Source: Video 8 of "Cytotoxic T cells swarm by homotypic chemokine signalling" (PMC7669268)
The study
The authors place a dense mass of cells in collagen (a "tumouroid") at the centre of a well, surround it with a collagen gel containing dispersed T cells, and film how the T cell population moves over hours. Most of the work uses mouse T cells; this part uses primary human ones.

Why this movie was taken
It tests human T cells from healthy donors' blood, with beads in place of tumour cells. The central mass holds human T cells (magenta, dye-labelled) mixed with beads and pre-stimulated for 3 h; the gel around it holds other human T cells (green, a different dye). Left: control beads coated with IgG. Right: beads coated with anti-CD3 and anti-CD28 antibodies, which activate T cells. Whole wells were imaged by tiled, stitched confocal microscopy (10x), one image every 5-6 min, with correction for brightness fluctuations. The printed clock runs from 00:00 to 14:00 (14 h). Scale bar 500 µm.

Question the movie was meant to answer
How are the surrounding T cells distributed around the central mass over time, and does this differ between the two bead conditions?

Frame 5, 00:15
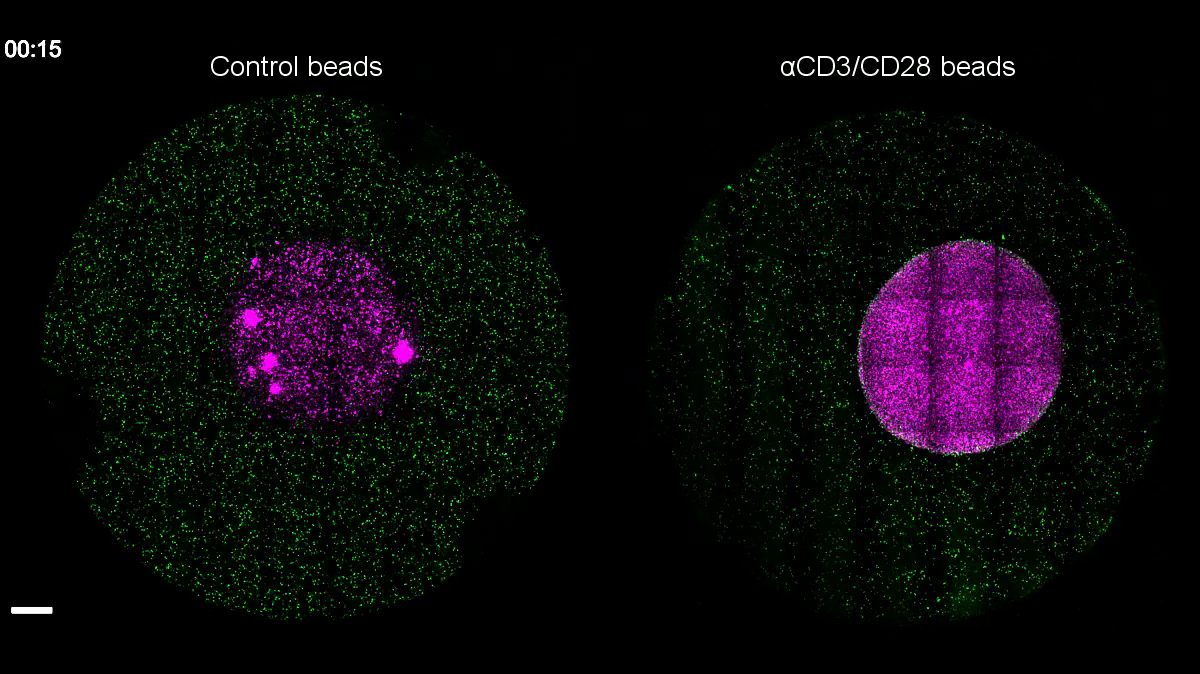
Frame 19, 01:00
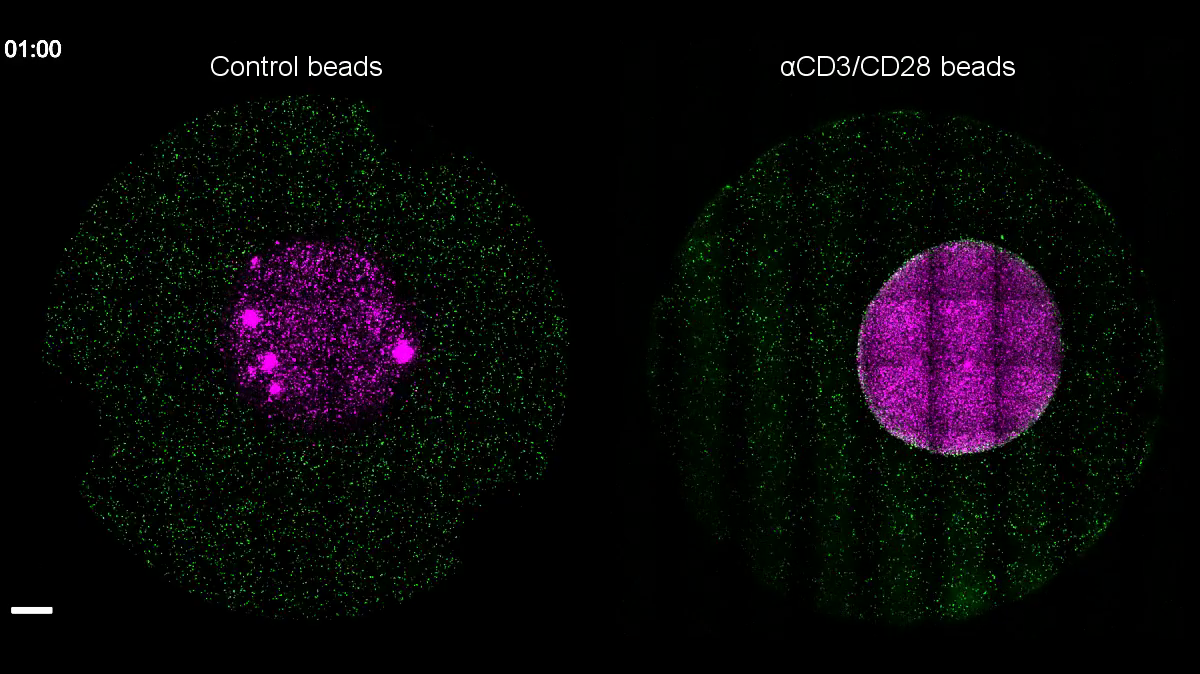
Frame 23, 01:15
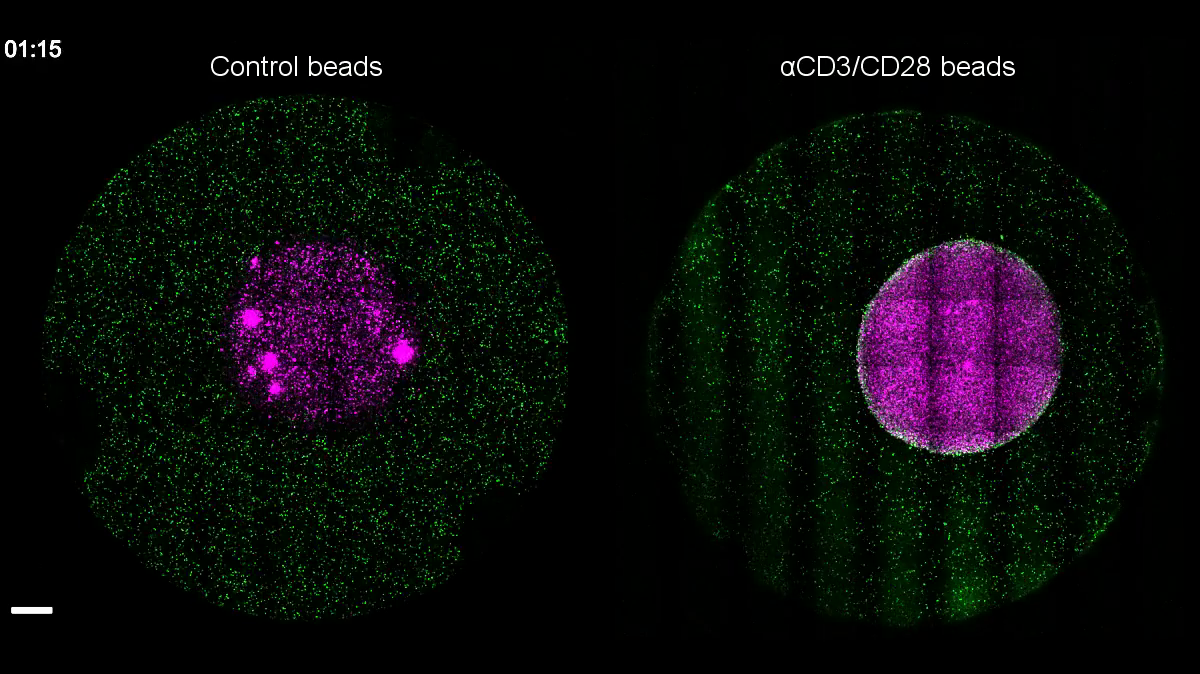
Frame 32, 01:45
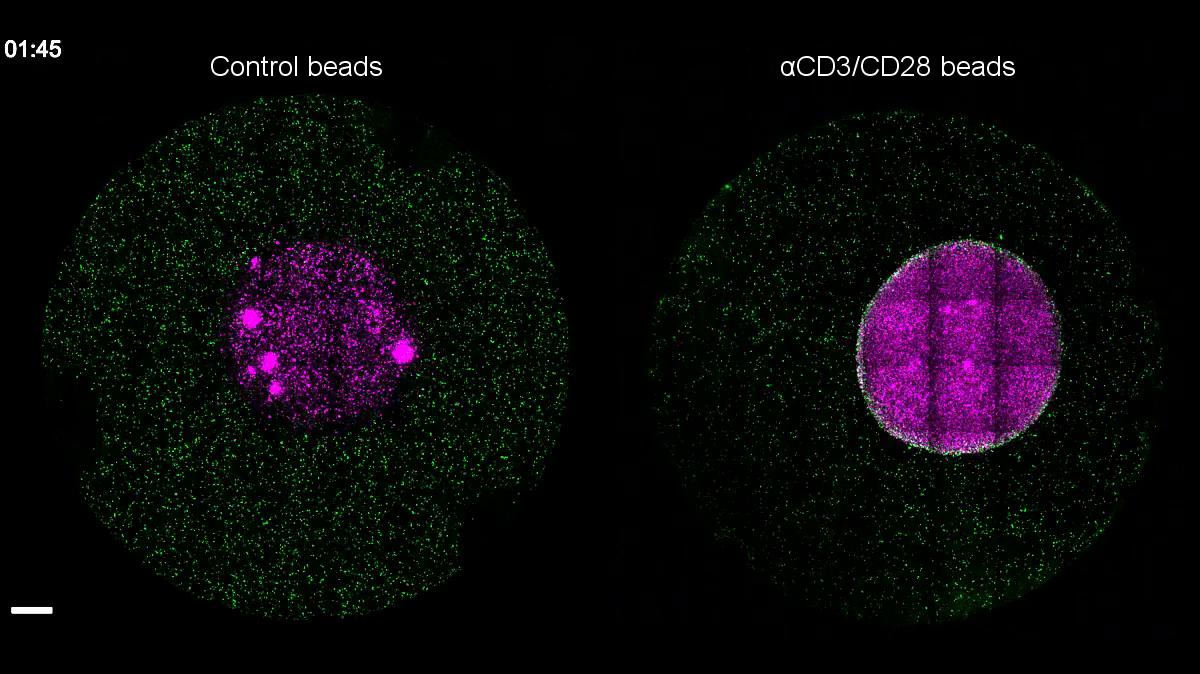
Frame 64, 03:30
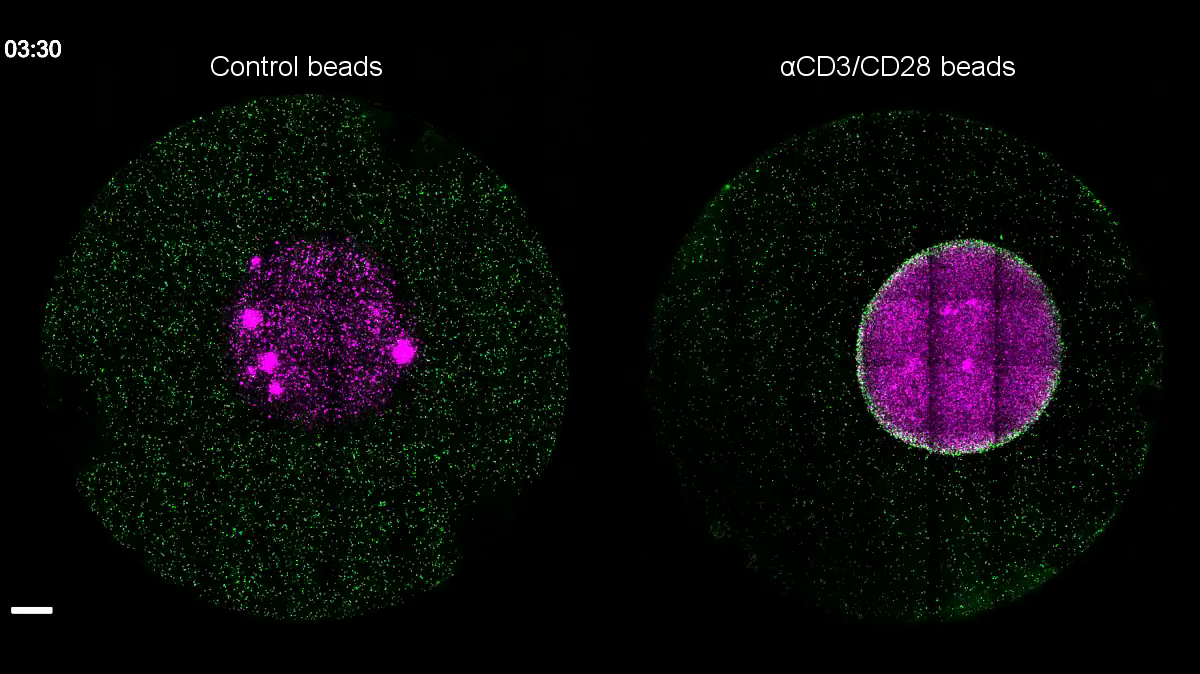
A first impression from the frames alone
Activated human T cells, without tumour cells, gather other T cells into a closed band. The frames show outer T cells becoming concentrated all round the activated mass. The change is detectable by about 01:00, plain by 03:30, and slows by about 09:00. The IgG mass gains no such band. CCR5-ligand release by stimulated T cells is established from other work. Inference: receptor stimulation of the central cells is probably enough to start recruitment or capture, and target-cell killing or tumour products are not required. Unequal central packing and one displayed well per condition weaken the causal claim.

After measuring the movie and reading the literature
Bead-activated human T cells gather other T cells
Around one mass of human T cells mixed with activating beads, other T cells build up over 14 hours into a complete band just inside the mass's edge, while one control mass gains none, as the source paper itself shows and plots.

This movie cannot test cause: it shows one well per condition, with no blocker, no beads-alone mass and no matched packing. What it does show is that outer T cells gather round the activated mass (1 of 1 well) and not round the IgG mass (0 of 1), which is the result it was published to show.

Because the display was histogram-matched, I used rank. The band holds 18% of the brightest green pixels at 00:00, 38% at 01:00, 72% at 03:30, 86% at 09:00 and 87% at 14:00, on 9% of the area; round the IgG mass it stays near 1% on 8%. The activated band is complete, 24 of 24 sectors, from 03:30. Intensity ratios agree. Drift and saturation are negligible, and core green does not rise with the band.

Several measurements qualify the story. A partial rim, 19 of 24 sectors, is there at the first frame, and the paper's own index starts near 0.37 against 0.1 in the control. The peak lies about 36 µm inside the edge and the inner limit deepens to about 256 µm, so cells enter shallowly. Outer puncta fall by 27% while they rise by 15% in the control, but the fall is not ordered by distance, so it gives no sign of a gradient.

Related bands occur in 3 of 3 engaged wells of the two other movies opened, with no band round fibroblasts and a weak one in the non-cognate well; those use tumour cells.

The likeliest cause is chemokine recruitment followed by retention. That comes from the paper: outer human cells move with directional bias, lost under a CCR2/CCR5 blocker, and supernatant of bead-activated cells attracts T cells; CCL3 and CCL4 messages rise. In mouse, beads can replace tumour cells, beads alone gather few cells, and beads with central Ccr5-/- CTLs gather many of unrelated specificity. I found no human beads-alone control and no human swarming index under blocker, so the share due to bead capture in this well stays untested.

The source states the finding, shows it in Fig 6D and plots it in Fig 6E,F. Four searches found nothing closer. The observation is sound, the inference is largely the authors' own, and nothing substantive is left as new.

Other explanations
(1) Arrest on, or capture by, anti-CD3/CD28 beads. For: the antibodies bind any T cell (established); peak just inside the edge. Against as sole cause: human directional bias lost with Cenicriviroc; in mouse, cognate beads alone give only a weak rise (M about 0.08 to 0.18) while cognate beads with central Ccr5-/- CTLs pull in outer cells of unrelated specificity (M about 0.15 to 0.62) (Fig 1 supp 1, read by eye). The human equivalent was not found. Added contribution about 60%; sole cause about 12%. (2) Unequal packing or mass structure: denser, sharper activated mass. Cause of the early rim about 35%; of the whole growing band about 7%. (3) Display or bleed-through artefact: rank measures reproduce the rise and core green does not rise with the band; under 3%. (4) Gel contraction: outline stable, band deepens inward; under 5%. Contributions can overlap, so these do not sum to one.

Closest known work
PMC7669268 (opened; figures): same wells, same result, same conclusion, plus the directional tracking and blockade the first reader proposed. Left as new: nothing substantive; only the caveats that the rim predates imaging (visible in its Fig 6D-F, not discussed in passages read) and that packing is unequal. Four searches returned no closer paper on human T cells gathering round bead-activated T cells; the source is the top hit of a check. PMC6696622 (abstract only, not opened) concerns mouse CD8 T cell CCL3/CCL4, not gathering. Cristillo et al. 2003 is cited by the source for human chemokine upregulation, not opened.

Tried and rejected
Within-frame intensity ratios as the main evidence: replaced by rank measures, since histogram matching can alter ratios. Claim that the band was closed by frame 5: narrowed, the rank test gives 20 of 24 sectors there and 24 of 24 at 03:30. Puncta counts in the band: uninformative, cells merge. Distance-ordered depletion as a sign of chemotaxis: came out against it, or uninformative. Bleed-through, drift, saturation, repeats: checked, do not explain the band. First geometry script failed and was redone.

